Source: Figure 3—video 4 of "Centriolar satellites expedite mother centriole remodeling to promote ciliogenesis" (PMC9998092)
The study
The authors made mice lacking PCM1, a protein needed to form centriolar satellites (small granules around the centrosome and the base of cilia), and examined primary and motile cilia in tissues and cultured cells.

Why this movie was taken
It is the wild-type control for high-speed filming of motile cilia on the airway lining, to be compared with a matching movie from a Pcm1 mutant mouse. It shows a wholemount preparation of trachea from a 3-month-old wild-type mouse. Single greyscale panel with no fluorescent marker, so light and dark reflect only the optical appearance of the sample; the dark and pale regions are not labelled. The methods give a 60x water-immersion objective and 250 frames per second (4 ms per frame). The printed clock runs from 0 to 996 ms, so about 1 s of real time is shown. Scale bar 5 µm.

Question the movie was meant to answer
What movement, if any, do the cilia on a wild-type trachea show, with what pattern and how fast?

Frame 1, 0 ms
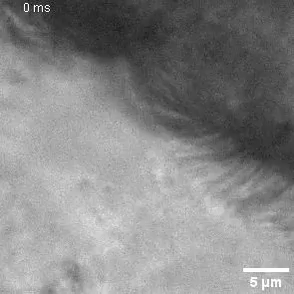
The edge of a mouse tracheal lining carries a fringe of motile cilia, caught here in a single instant. The dark mass is probably the epithelium, seen roughly side-on, and the paler area the fluid over its surface. Fine parallel striations several micrometres long reach from the tissue into that fluid, as expected for cilia of multiciliated cells.

Each such cell normally carries a hundred or more cilia, each growing from a basal body docked at the apical membrane. Dynein motors slide the axoneme's microtubule doublets against one another, and the structures restraining that sliding turn it into bending. A fast effective stroke and a slower recovery stroke, coordinated among neighbours, propel mucus and fluid. In other mouse airway preparations cilia beat at roughly 10–20 Hz, so 4 ms sampling should give a dozen or more frames per cycle. This wild-type record sets the baseline for asking whether cilia formed without PCM1 and satellites beat normally.

Neighbouring cilia lean together within a tuft, but their angle changes along the border, from slanting out into the fluid to lying closer to the tissue. Those angles could be different beat phases or fixed differences between cells; one frame cannot show whether they are moving.

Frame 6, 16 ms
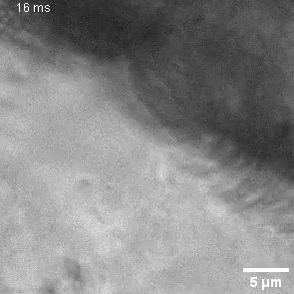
The cilia are moving: within 16 ms the fringe has rearranged, while the tissue border and the specks in the fluid have hardly shifted, so drift of the whole preparation cannot explain it. Dynein-driven bending of the axonemes is the likely cause, since passive jiggling should not reshape whole tufts together this fast.

The change is graded and differs along the border. In the middle tuft, cilia that stood out as long streaks against the tissue fade over successive frames, leaving a smoother, paler edge, probably as they swing away or tilt out of focus. Farther along, the long slanting cilia stay clear through the first several milliseconds, then break into shorter streaks near their outer ends. Neighbours within a tuft change together, so the varied angles noted earlier are at least partly differences in beat phase.

At a typical 10–20 Hz, 16 ms would cover only about a sixth to a third of a cycle. No posture has yet recurred, so beat rate and stroke direction remain open.

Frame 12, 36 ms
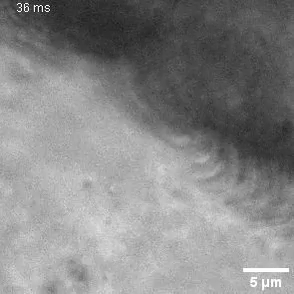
The axonemes are now visibly bending: cilia beyond the middle tuft, which were nearly straight slanting streaks at 16 ms, are bowed into nested arcs by 28–36 ms. Each arc leaves the tissue, then curves so that its outer part sweeps back toward the middle of the border. A rigid rod pivoting at its base would stay straight, so this curvature supports active bending along the shaft, with dynein sliding presumably unequal on the axoneme's two sides.

The arcs appear first in cilia nearest the middle tuft, from about 24 ms, and then farther along by 32 ms, when neighbours lie in parallel curves. That order suggests a phase lag between adjacent groups, but one pass cannot establish a metachronal wave. The strong curl would suit a recovery stroke, or the turn between strokes, though its direction relative to mucus flow is unknown.

The middle tuft stays mostly smooth, with no clear return of its earlier streaks. No full cycle is evident by 36 ms, so the rate remains open.

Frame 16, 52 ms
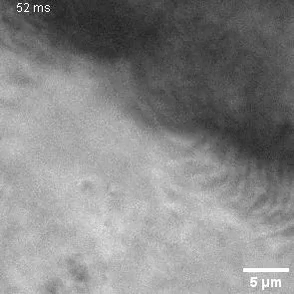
The strong bend has passed to cells farther along the border, while the cilia beside the middle tuft uncurl. The nested arcs beside the tuft are sharpest at 36–40 ms, then fade from 44 ms as darker curved shafts appear in the cilia farther away. At 48–52 ms those farther cilia are still bent: they rise steeply from the tissue as a fine comb, and their outer parts curve back toward the tuft. The shafts closest to the tuft by then lie nearly flat along the border.

This repeats the order in which the arcs first appeared, which strengthens the case for a phase lag between neighbouring groups, though still within a single pass. Steep bases with trailing outer parts suggest that the shaft is reorienting from its base while the tip lags. In motile cilia generally, a bend travels from base toward tip as dynein activity switches between sides of the axoneme. Tilt out of focus could also help erase the arcs. The curl has not returned anywhere, so beat rate and stroke direction remain open.

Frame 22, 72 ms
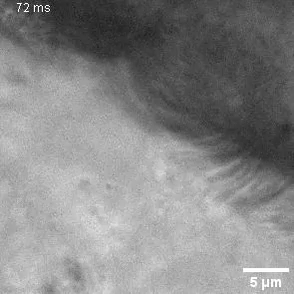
The beat is probably coming round to its starting posture. From 60 ms the middle tuft regains fine streaks against the tissue, clearest at about 64–68 ms. By 72 ms the cilia beyond it are again long, nearly straight and slanting, much as at the start. If this is the same phase, one cycle takes roughly 65–70 ms, or about 15 Hz, within the range known for mouse airway. It is a single recurrence, so the rate is provisional.

The return is again staggered. Cilia beside the middle tuft sharpen into shallow streaks by 56–64 ms, while those farther along still show short, steep striations near their bases, then blur. Only at 68–72 ms do these farther cilia reappear as long shafts leaning toward the middle tuft. This second pass in the same order makes metachronal coordination more likely, probably through hydrodynamic coupling between neighbours. The blur may reflect a fast swing or tilt out of focus, so I still cannot assign the effective stroke.

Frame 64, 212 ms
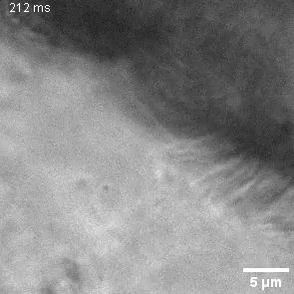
The fringe is keeping a steady beat, so ATP supply and dynein activity appear sustained over this interval. Cilia beyond the middle tuft are again long, nearly straight and slanting, as at 72 ms. Two cycles fit between, 70 ms each, which firms up the earlier estimate at about 14 Hz.

The latest cycle repeats the first in order and timing. Cilia lean toward the middle tuft until about 156 ms, curl into arcs beside it at 172 ms, become steeply curved farther along by 184–192 ms, then blur at 200 ms before leaning again by 212 ms. This recurring lag strengthens the case for metachronal coordination.

The strokes can now be guessed. In the arcs, shafts rise steeply while their outer parts trail toward the middle tuft, suggesting recovery away from it. The quick swing back, within about 20 ms, is probably the effective stroke, though out-of-plane motion could mislead.

The fluid is moving too. The clearest speck, well out from the fringe, rocks over about 0.7 µm, farthest in the presumed recovery direction near 180 ms and back by 212 ms, while the tissue stays within 0.1 µm. This is to-and-fro motion, so net transport cannot be judged.

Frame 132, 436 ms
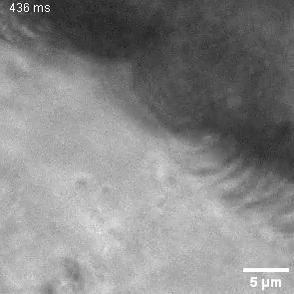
The main group of cilia is still beating at the same rate with the same waveform, so dynein motors and ATP supply show no sign of fatigue. The long slanting posture of 212 ms returns at about 420–428 ms, three cycles of roughly 70 ms, keeping the estimate near 14 Hz. By 436 ms these shafts are bowing again, much as at 368 ms.

The beat is clearly asymmetric. Beyond the middle tuft, cilia curl and steepen over about 30 ms, to 400 ms. Those nearest the tuft swing back by 412 ms and the rest by 416–420 ms, then hold their lean until about 428 ms. This fits a slow recovery and a fast effective stroke, as isolated mouse tracheal cilia show (PMC6197291), perhaps with a brief hold between beats. Stroke direction remains inferred, and the phase lag persists.

Not all cells share this rhythm. Cilia at the border's opposite end are active but slower, returning to a similar posture only near 120, 280 and 440 ms. That is about 155–160 ms per beat, or 6.5 Hz, so they are not locked to the main group.

Specks several micrometres from the fringe rock back and forth without clear net travel, so beating alone does not demonstrate transport here.

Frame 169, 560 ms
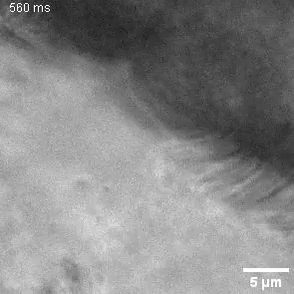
The axonemes of the main group repeat nearly the same bending programme from one beat to the next, with no sign of slowing. Beyond the middle tuft, the long leaning shafts return at about 492 and 560 ms in almost the same arrangement. Seven cycles since 72 ms average 70 ms, still about 14 Hz. Such repeatability suggests tightly regulated dynein switching in well-anchored cilia.

Within this cycle, the shafts bow from about 500 ms and are steeply curved by 528–532 ms. They blur at 544 ms and mostly lean again by 552–560 ms, so the presumed recovery still takes longer than the swing back. Cilia nearest the tuft regain their lean by 552 ms, while those farther along do so by 560 ms, so the phase lag persists.

The middle tuft keeps a slightly faster beat of its own. Its streaks against the tissue stand out at 456 and 516 ms, and seven of its beats since 68 ms average 64 ms, or 15.6 Hz. They were visible when the main group leaned at 72 ms but are absent when it leans at 560 ms, so the tuft is slipping past its neighbours.

Specks in the fluid rock over about 0.7 µm and return, so they are within reach of ciliary flow but are not carried off.

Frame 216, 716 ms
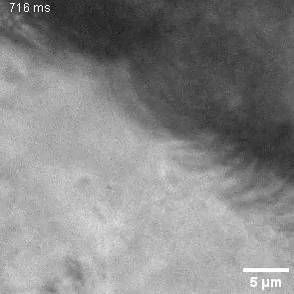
The main group goes on beating with the same rate and waveform, so through about 0.7 s the wild-type axonemes show no sign of tiring. Two cycles separate the long leaning posture at 560 ms from its return at about 704 ms, roughly 72 ms each. With slightly bowed shafts at 648 and again at 716 ms, this keeps the estimate near 14 Hz.

In the latest cycle, arcs form beside the middle tuft by 664 ms and steep curves lie farther along by 680 ms. The shafts blur at 692 ms and lean again by 700–708 ms, so the slow-curl, quick-return asymmetry and the phase lag both persist.

Neighbouring cells keep different time. The middle tuft shows its streaks at 576, 640 and 704 ms, 64 ms apart; at 704 ms they coincide with the main group's lean, as they nearly did at 68–72 ms. Gaining about one beat in nine, the tuft has slipped almost a full cycle past that group. Cilia at the border's opposite end keep their slower beat of about 6.5 Hz, with similar dark-edged streaks near 576 and again near 720–732 ms. Coupling therefore does not lock these cells to the main group.

Specks rock by about 0.6 µm without net travel, so fluid transport remains undemonstrated.

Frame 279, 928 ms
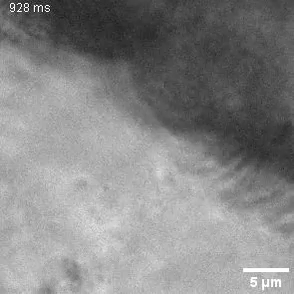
The main group is holding its rhythm to nearly the end of the 1 s record. Beyond the middle tuft the long lean returns at about 912–916 ms, three cycles after 704 ms. From 72 ms to here twelve cycles fit, averaging about 70 ms, or 14 Hz, with no drift. By 928 ms the shafts are starting to bow, close to their phase at 716 ms. The latest beat keeps its asymmetry: the cilia curl from about 868 to 892 ms, then swing back within about 20 ms.

Specks in the fluid rock over about 0.7 µm here. Part of that motion follows the main group, going in the recovery direction as the cilia curl and back as they swing toward the middle tuft. An equally large part runs at about 8.7 Hz, which matches no cilia in view and probably comes from cells outside the field. The tissue border is steady, so shaking of the preparation cannot explain it. The specks keep returning, and net transport remains undemonstrated.

At the border's opposite end, cilia look different from 716 ms although the main group is in a similar phase, as their slower beat predicts.

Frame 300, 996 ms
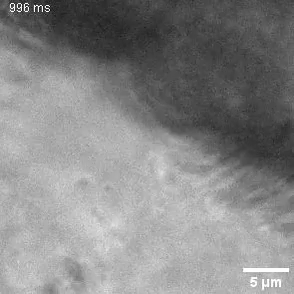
The main group completes one more beat and ends the 1 s record with its rhythm intact. Beyond the middle tuft the shafts curl beside it by 940–952 ms, and farther along they are steeply curved by 960 ms. They blur at 972 ms and stand out as long leaning shafts by 988 ms, about 72–76 ms after the last lean. Thirteen cycles since 72 ms average about 70 ms, or 14 Hz, with no sign of slowing.

The middle tuft's streaks return at 964 ms, 64 ms after 900 ms, and now lead the main group's lean by about 24 ms rather than about 4 ms, as at 68–72 ms and near 704 ms. Its faster beat keeps carrying it ahead.

The wild-type baseline is therefore a regular, asymmetric beat with a repeatable phase lag within one group, while other cells keep their own rates. The mutant can be compared for rate, waveform, regularity and coordination, but rate must be compared cell by cell. This movie alone says nothing about how PCM1 contributes.

Specks end about 0.3 µm from their 928 ms positions, on the side away from the leaning tips, but within their usual rocking, so sustained transport remains undemonstrated and stroke direction inferred.

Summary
Multiciliated cells on the tracheal lining bend their cilia in a repeating cycle, which normally moves mucus. In cilia generally, dynein slides microtubule doublets and structural restraints convert that sliding into bending. Here the cilia beyond the middle tuft began long, straight and leaning (0 ms), bowed into arcs (28–40 ms), stood steeply with outer parts still curved at 48–52 ms, and leaned again by 72 ms. That sequence recurred to the end, with leaning shafts at 212, 420–428, 560, 704, 912–916 and 988 ms. The curl took about 30 ms and the swing back less than 20 ms, fitting a slow recovery stroke and a fast effective stroke, although the stroke assignment is inferred. Arcs formed beside the tuft before they did farther along, so neighbouring groups beat with a lag. Some fourteen similar beats with no progressive slowing imply sustained ATP supply and dynein activity. Other cells kept different time: the middle tuft beat slightly faster and the border's opposite end less than half as fast. Specks in the fluid rocked but showed no sustained travel.

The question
The wild-type cilia beat actively and rhythmically, the main group at about 14 Hz (70 ms per cycle), the middle tuft at about 15.6 Hz (64 ms) and the opposite end at about 6.5 Hz (155 ms). Other wild-type mouse tracheas have given about 10 Hz (PMC8008965) to 20 Hz (PMC12566158). The movie answers clearly that they move and how fast, but one rate does not describe the whole field. It also shows an asymmetric waveform, with bowed shafts at 28–40 and 716 ms, and a local phase lag. It answers only partly on pattern, because out-of-plane motion blurs the swing, effective-stroke direction is inferred and transport is not demonstrated. One field from one animal cannot give the wild-type range, nor reveal PCM1's role without the mutant.

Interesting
1. Within the main group the steepest posture passes along about 6 µm of border in roughly 6 ms, every beat. Yet the middle tuft beside it slips past, its streaks nearly coinciding with the main group's lean at 68–72 and 704 ms but leading it by about 24 ms at 964 ms. Coupling may therefore hold within a cell or small patch but fail to lock cells of different natural rate. I am confident of the rates, less of the cause. Marking cell borders and mapping phase, in normal and raised viscosity, would test this.

2. Cilia hold their lean for about 10 ms after swinging back (about 420–428 ms), suggesting a short rest before recovery. Intervals between beats have been reported in isolated mouse tracheal cilia, where raising pH shortened them (PMC11312401). Confidence is modest, since tilt could hide motion. Tracing single axonemes at higher frame rates, at different ATP levels and pH, would test it.

3. The clearest speck rocks by about 0.4–0.8 µm, with one component at the main group's 14 Hz and an equally large one near 8.7 Hz that matches no cilia in view. The fluid probably sums the pull of several cells, some outside the field, and the specks return because they are tethered or in viscoelastic mucus. The steady tissue border argues against shaking. I am confident of the two rhythms, less of their sources. Tracking added beads over a wider field, before and after mucus removal, would separate these.

